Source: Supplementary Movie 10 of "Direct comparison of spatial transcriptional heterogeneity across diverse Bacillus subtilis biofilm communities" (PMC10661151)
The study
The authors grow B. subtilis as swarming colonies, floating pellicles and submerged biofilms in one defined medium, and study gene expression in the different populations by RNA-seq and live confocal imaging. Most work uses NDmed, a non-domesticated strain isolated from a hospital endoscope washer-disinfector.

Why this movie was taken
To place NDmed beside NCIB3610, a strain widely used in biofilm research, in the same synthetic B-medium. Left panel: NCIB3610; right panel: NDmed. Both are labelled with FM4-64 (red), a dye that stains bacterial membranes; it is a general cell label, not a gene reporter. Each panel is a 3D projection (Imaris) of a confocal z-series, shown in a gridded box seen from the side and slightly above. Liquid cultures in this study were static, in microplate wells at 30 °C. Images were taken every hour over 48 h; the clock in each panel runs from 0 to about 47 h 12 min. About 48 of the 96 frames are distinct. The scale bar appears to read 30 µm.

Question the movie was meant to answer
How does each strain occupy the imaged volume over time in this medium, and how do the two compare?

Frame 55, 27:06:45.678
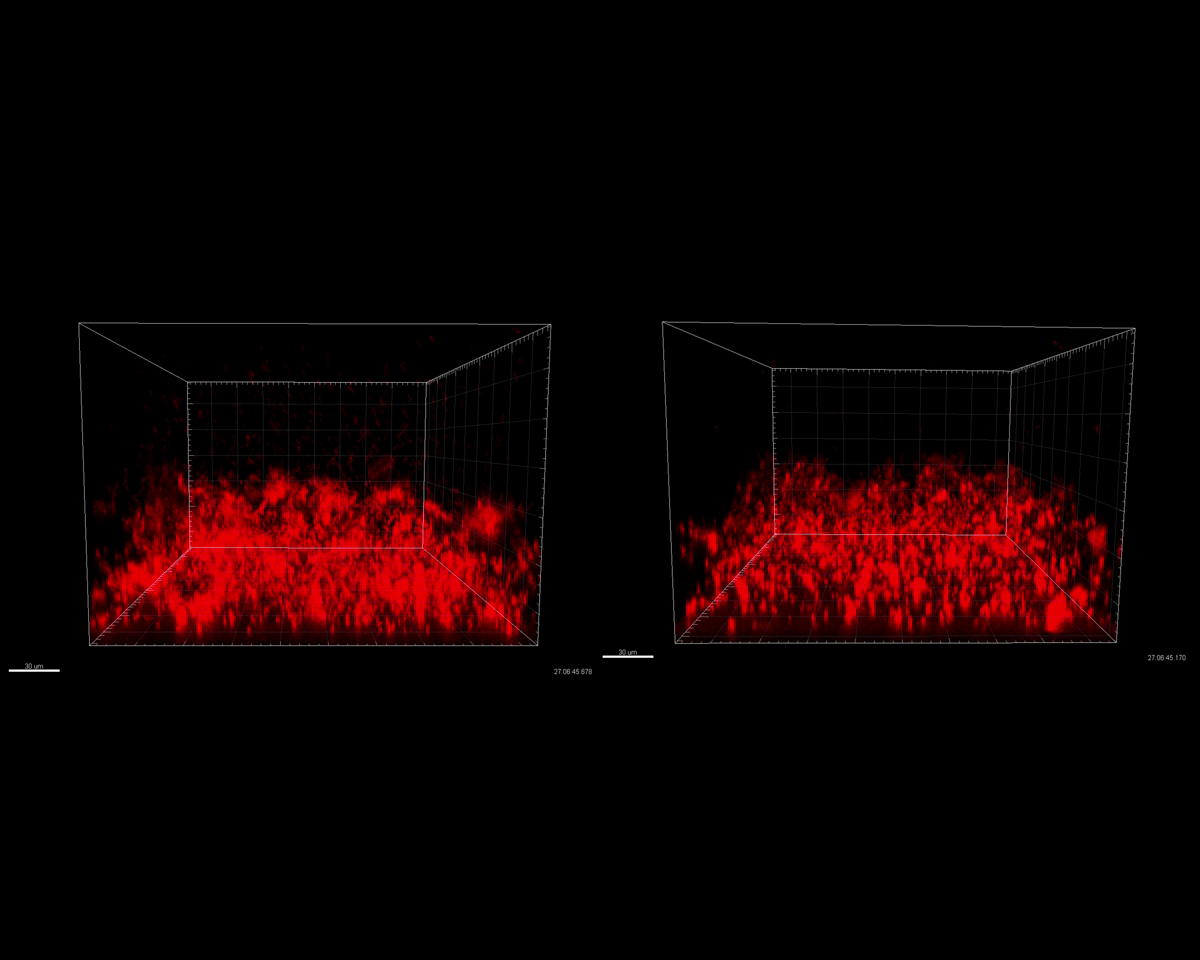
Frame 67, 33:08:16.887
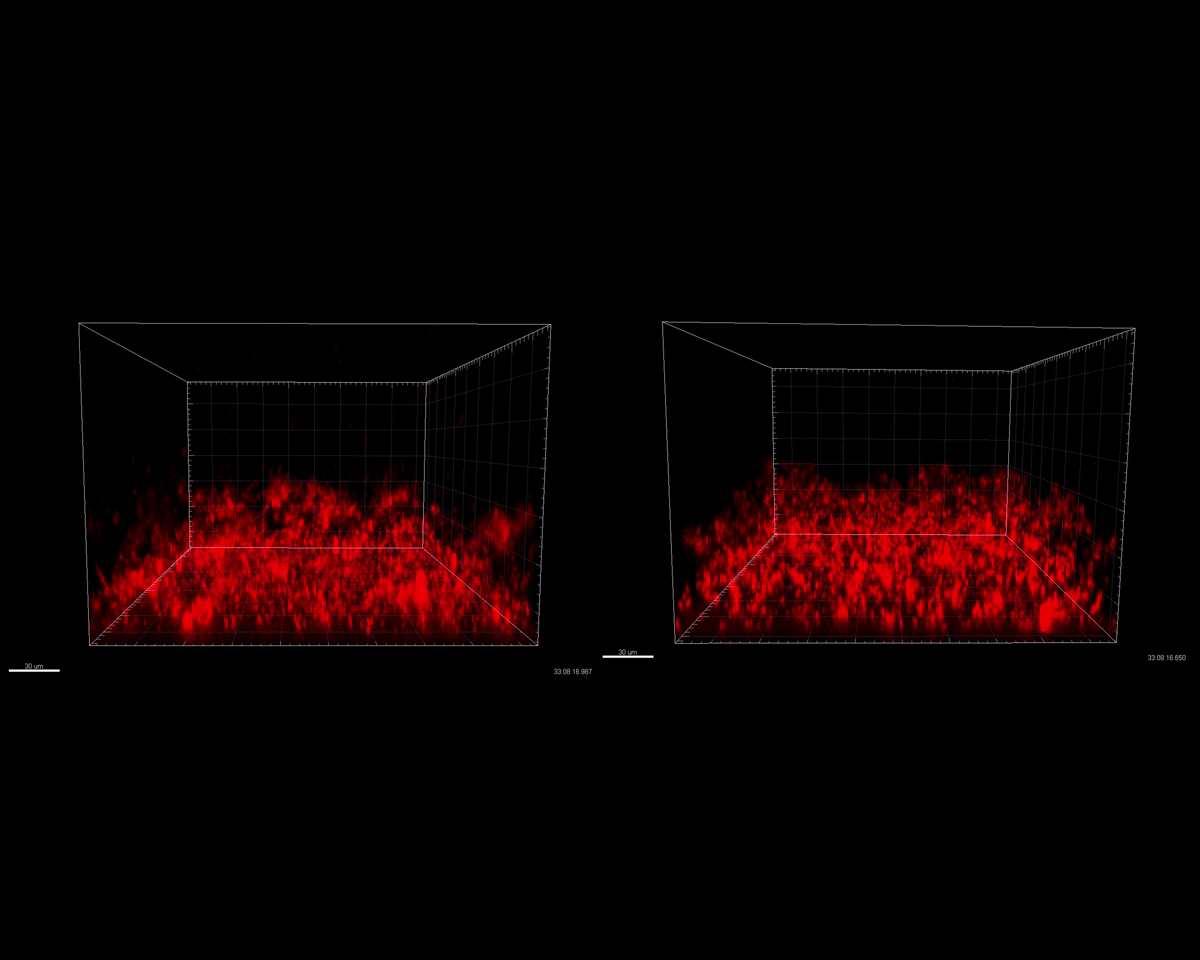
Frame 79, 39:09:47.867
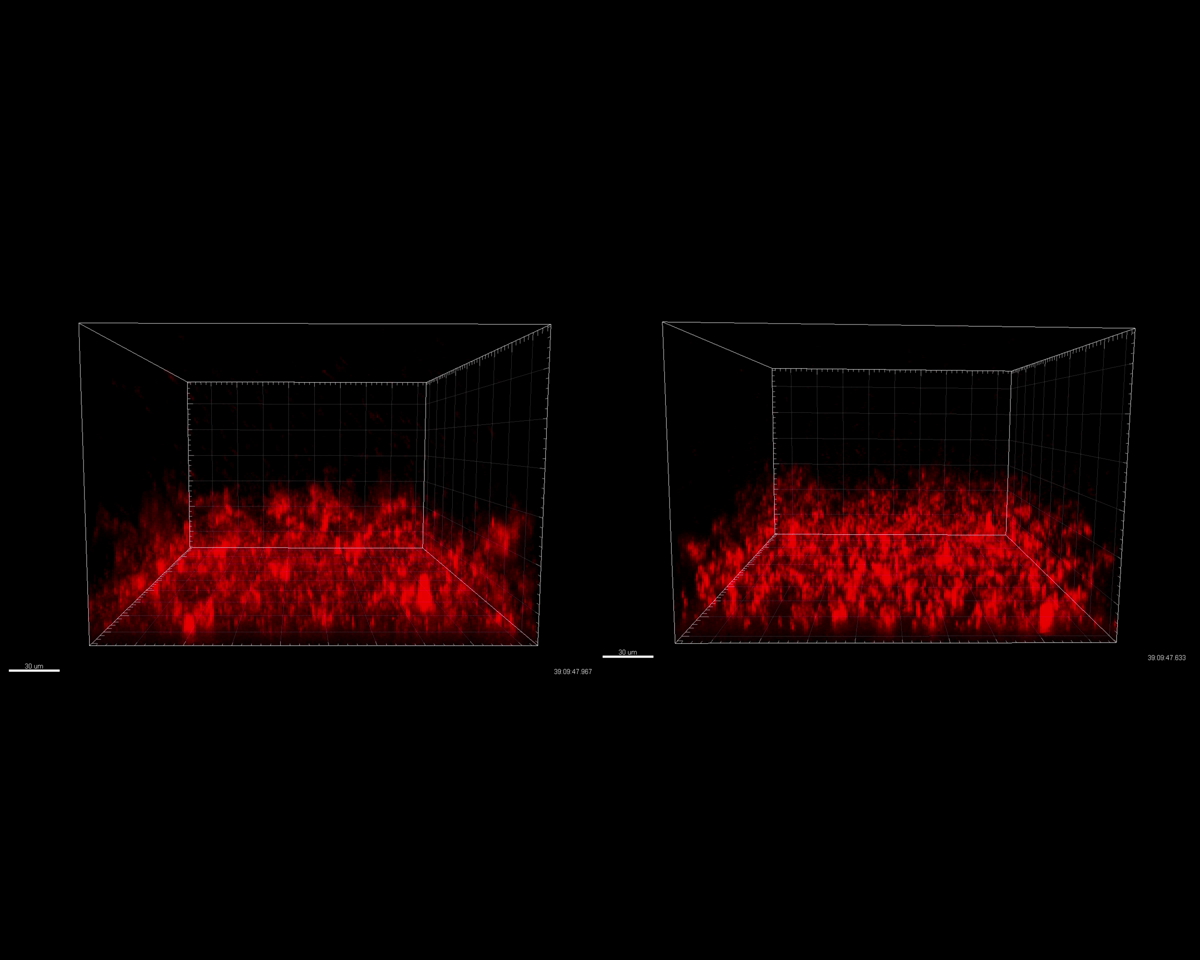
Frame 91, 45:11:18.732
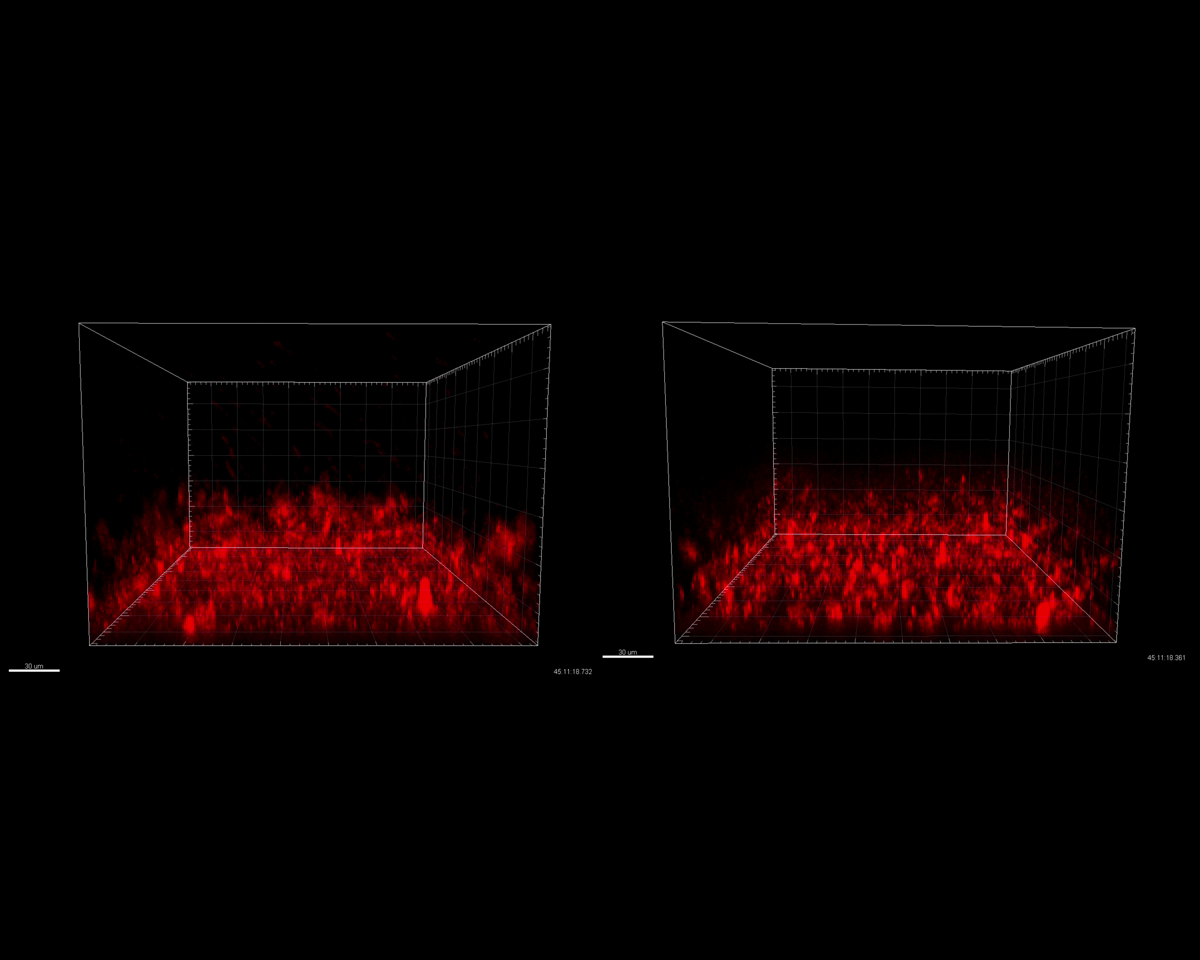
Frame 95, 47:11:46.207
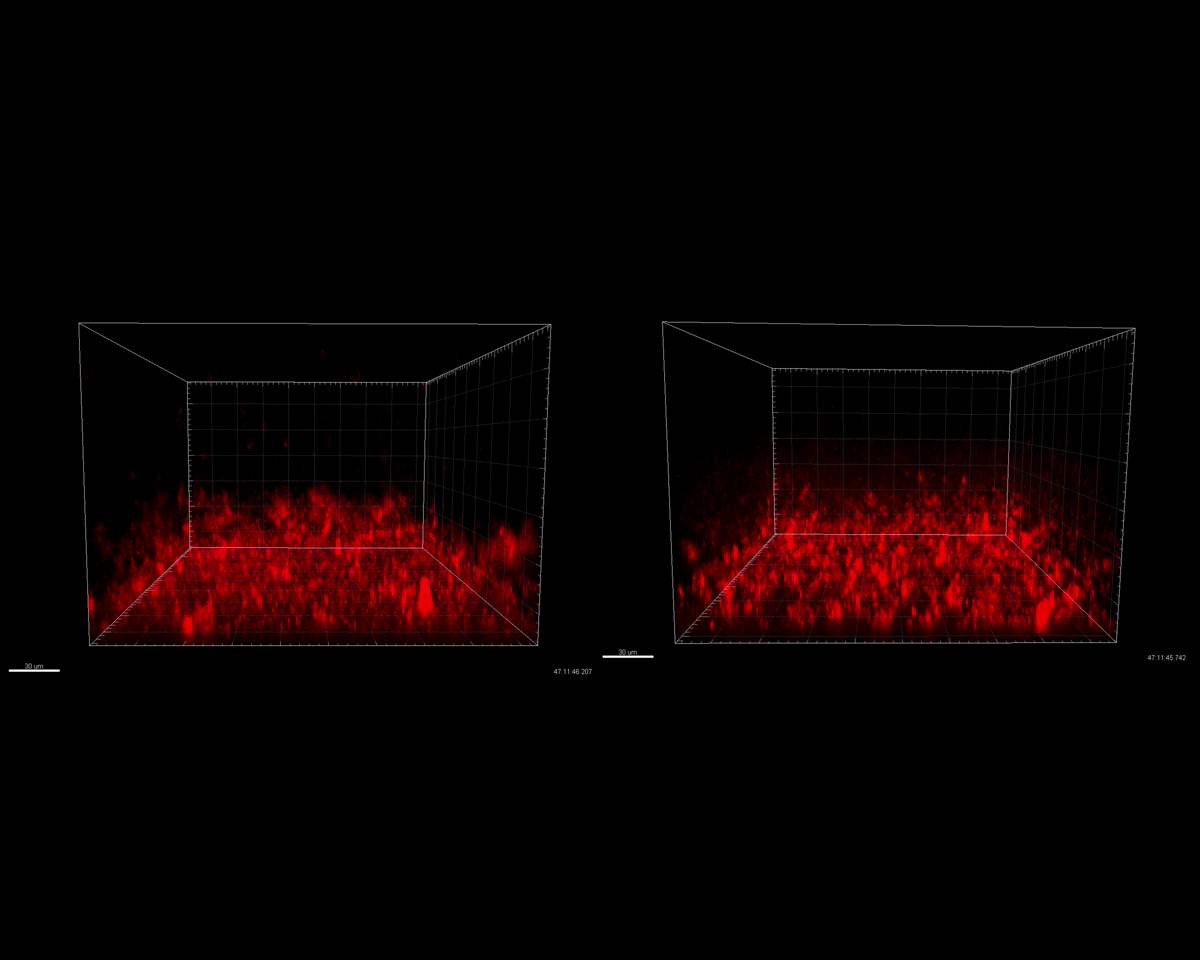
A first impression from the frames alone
A late haze spreads upward from the NDmed layer as a flat-topped band, only in this strain. Seen: from about 44 h a faint signal appears directly above the layer across its width. It reaches higher by 45 and 47 h, while the upper liquid stays dark, the large clumps stay put and NCIB3610 gains no such haze. A general background rise should not be strain-specific or stop at a height. Inference: this may be a front of small membrane material or fast swimmers leaving the layer together. Established: in B. subtilis, prophage-encoded endolysin can cause explosive lysis that releases membrane vesicles, which a membrane dye should label. Late return of motility is the main living-cell alternative.

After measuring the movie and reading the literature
Late haze rises above one aging bacterial layer
In the last five hours of a two-day movie, a faint membrane-dye haze builds up above the one Bacillus biofilm filmed of strain NDmed but not above the one of NCIB3610; dying cells from a late death wave already reported in NDmed are the likeliest, untested, cause.

The needed tests come first: no viability dye was used with FM4-64, and each strain has one FM4-64 well. Cause and strain specificity are therefore untested.

What is seen is clear. Over two days both strains settle into a thick layer on the well bottom. In the last five hours the NDmed well (1 of 1) gains a faint veil of membrane-dye signal above the layer; the NCIB3610 well (0 of 1) does not. The veil's upper contour, steady until 42 h, climbs 35 pixels by 47 h, while the dense layer's top stays put and gets no brighter. NCIB3610 shows only scattered streaking cells. The 'flat top' is a smooth decline with height meeting the display's black level, so it is not proof of a sharp front.

Related hazes occur in 2 of 5 other movies, with other labels. With propidium iodide, signal above the layer is lowest near 41-42 h and more than doubles by 47 h, while GFP only returns to its earlier level. In the motility-reporter well a smooth green haze rises earlier, 37-42 h, then turns grainy. Movies 4, 8 and 9 show discrete cells or nothing comparable.

The paper already describes a second wave of dead cells at about 42 h, plotted in Fig. 2d and in 3 of 3 replicates in Supplementary Fig. 12. Time and place match, so I favour dying cells and debris, at slightly under even odds. Evidence against: the first death wave (15-24 h) has no matching membrane-dye haze in the supplied stills; the late iodide rise spans the whole height and only regains its level of 25-29 h; and the motility-reporter haze comes five hours earlier. Living or loosened cells remain a serious rival, and a soluble-signal rise shaped by depth and display a weaker one.

The vesicle idea has a precedent: FM4-64 labels vesicles released by dying B. subtilis through a prophage endolysin (PMC5589764). Nothing here resolves vesicles. Free vesicles or swimmers would cross this distance in seconds to minutes (established physics), so a climb over hours points to a growing amount of material, or to material held in place, not a front leaving together.

What is left as new is small: a membrane-dye haze in one well, probably another view of a reported death wave, not described in the parts of the paper I read. FM4-64 with a viability dye, in replicate wells of both strains past 48 h, would settle it.

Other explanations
1. Living motile cells or loosely packed late regrowth leaving the layer (about 0.33). Not testable here at hourly stacks.
For: Movie 6 hag-GFP haze, y = 330 from 4.8 (37 h) to 11.2 (42 h), with tapA red at that height only 0.8 to 2.1; streaking cells in the liquid of Movie 4 at 40-48 h; skfA-mutant GFP kymographs extend upward near 40-45 h; grainy look at 47 h.
Against: swimmers elsewhere appear as separate streaks or specks through the whole height (Movie 4; NCIB3610), not a smooth basal band; GFP rose much less than PI in Movie 5.

2. Rise in soluble or unbound signal, shaped into a flat top by depth attenuation and the display floor (about 0.17). The profile test was run and is undecided.
For: hard zero above the ramp; smooth texture at 45 h.
Against: absent in NCIB3610, whose clock matches to within about 0.5 s per time point at the end, suggesting the same run (inference); NDmed layer brightness does not rise with it.

3. Vesicle front from prophage-triggered lysis as the main material (about 0.05).
For: FM4-64 labels such vesicles at B. subtilis cell death (PMC5589764).
Against: nothing here resolves vesicles; the paper reports low, stable prophage and mobile-element transcription in its RNA-seq, though not at 44 h. Particles about 100 nm across diffuse tens of um in minutes (established physics), so a 5-h climb cannot be their free spreading front; it would need a growing source or trapping.

4. Drift, focus or duplicated frames: excluded for the basic observation.

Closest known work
Nearest: PMC10661151 (opened, source). Same strain, medium and time window; second death wave seen with PI above the layer, 3 of 3 replicates. Left as new: only the FM4-64 haze in one NDmed well and its absence in one NCIB3610 well.
PMC5589764 (passages opened): FM4-64-labelled membrane vesicles released from dying B. subtilis through PBSX endolysin, and triggered in neighbours. Same dye, species and link to death; differs in being single cells of strain 168, not a haze over a submerged biofilm.
PMC4834629 (abstract only): explosive lysis makes vesicles in Pseudomonas biofilms; different organism.
PMC3022735 and PMC8003051 (abstract openings only): architecture and genetics of B. subtilis submerged biofilms; late haze not mentioned there.

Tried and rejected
Stage drift or focus: rejected, layer-top contour fixed. Gain rise as cause: rejected; layer signal does not rise with the haze. Frame duplication: every second frame repeats, but hourly steps are real. Moving-front versus threshold-crossing on the intensity profiles: undecided, because the display floor hides the offset. Contour tracking in the hag movie failed (compressed background and grid lines); row means were used instead. Movie 9 late rows were cut off in the printed output, so it was judged by eye. The first death wave window (15-24 h) in Movie 10 was judged by eye only. Two of ten searches were used, so absence from print is not claimed.

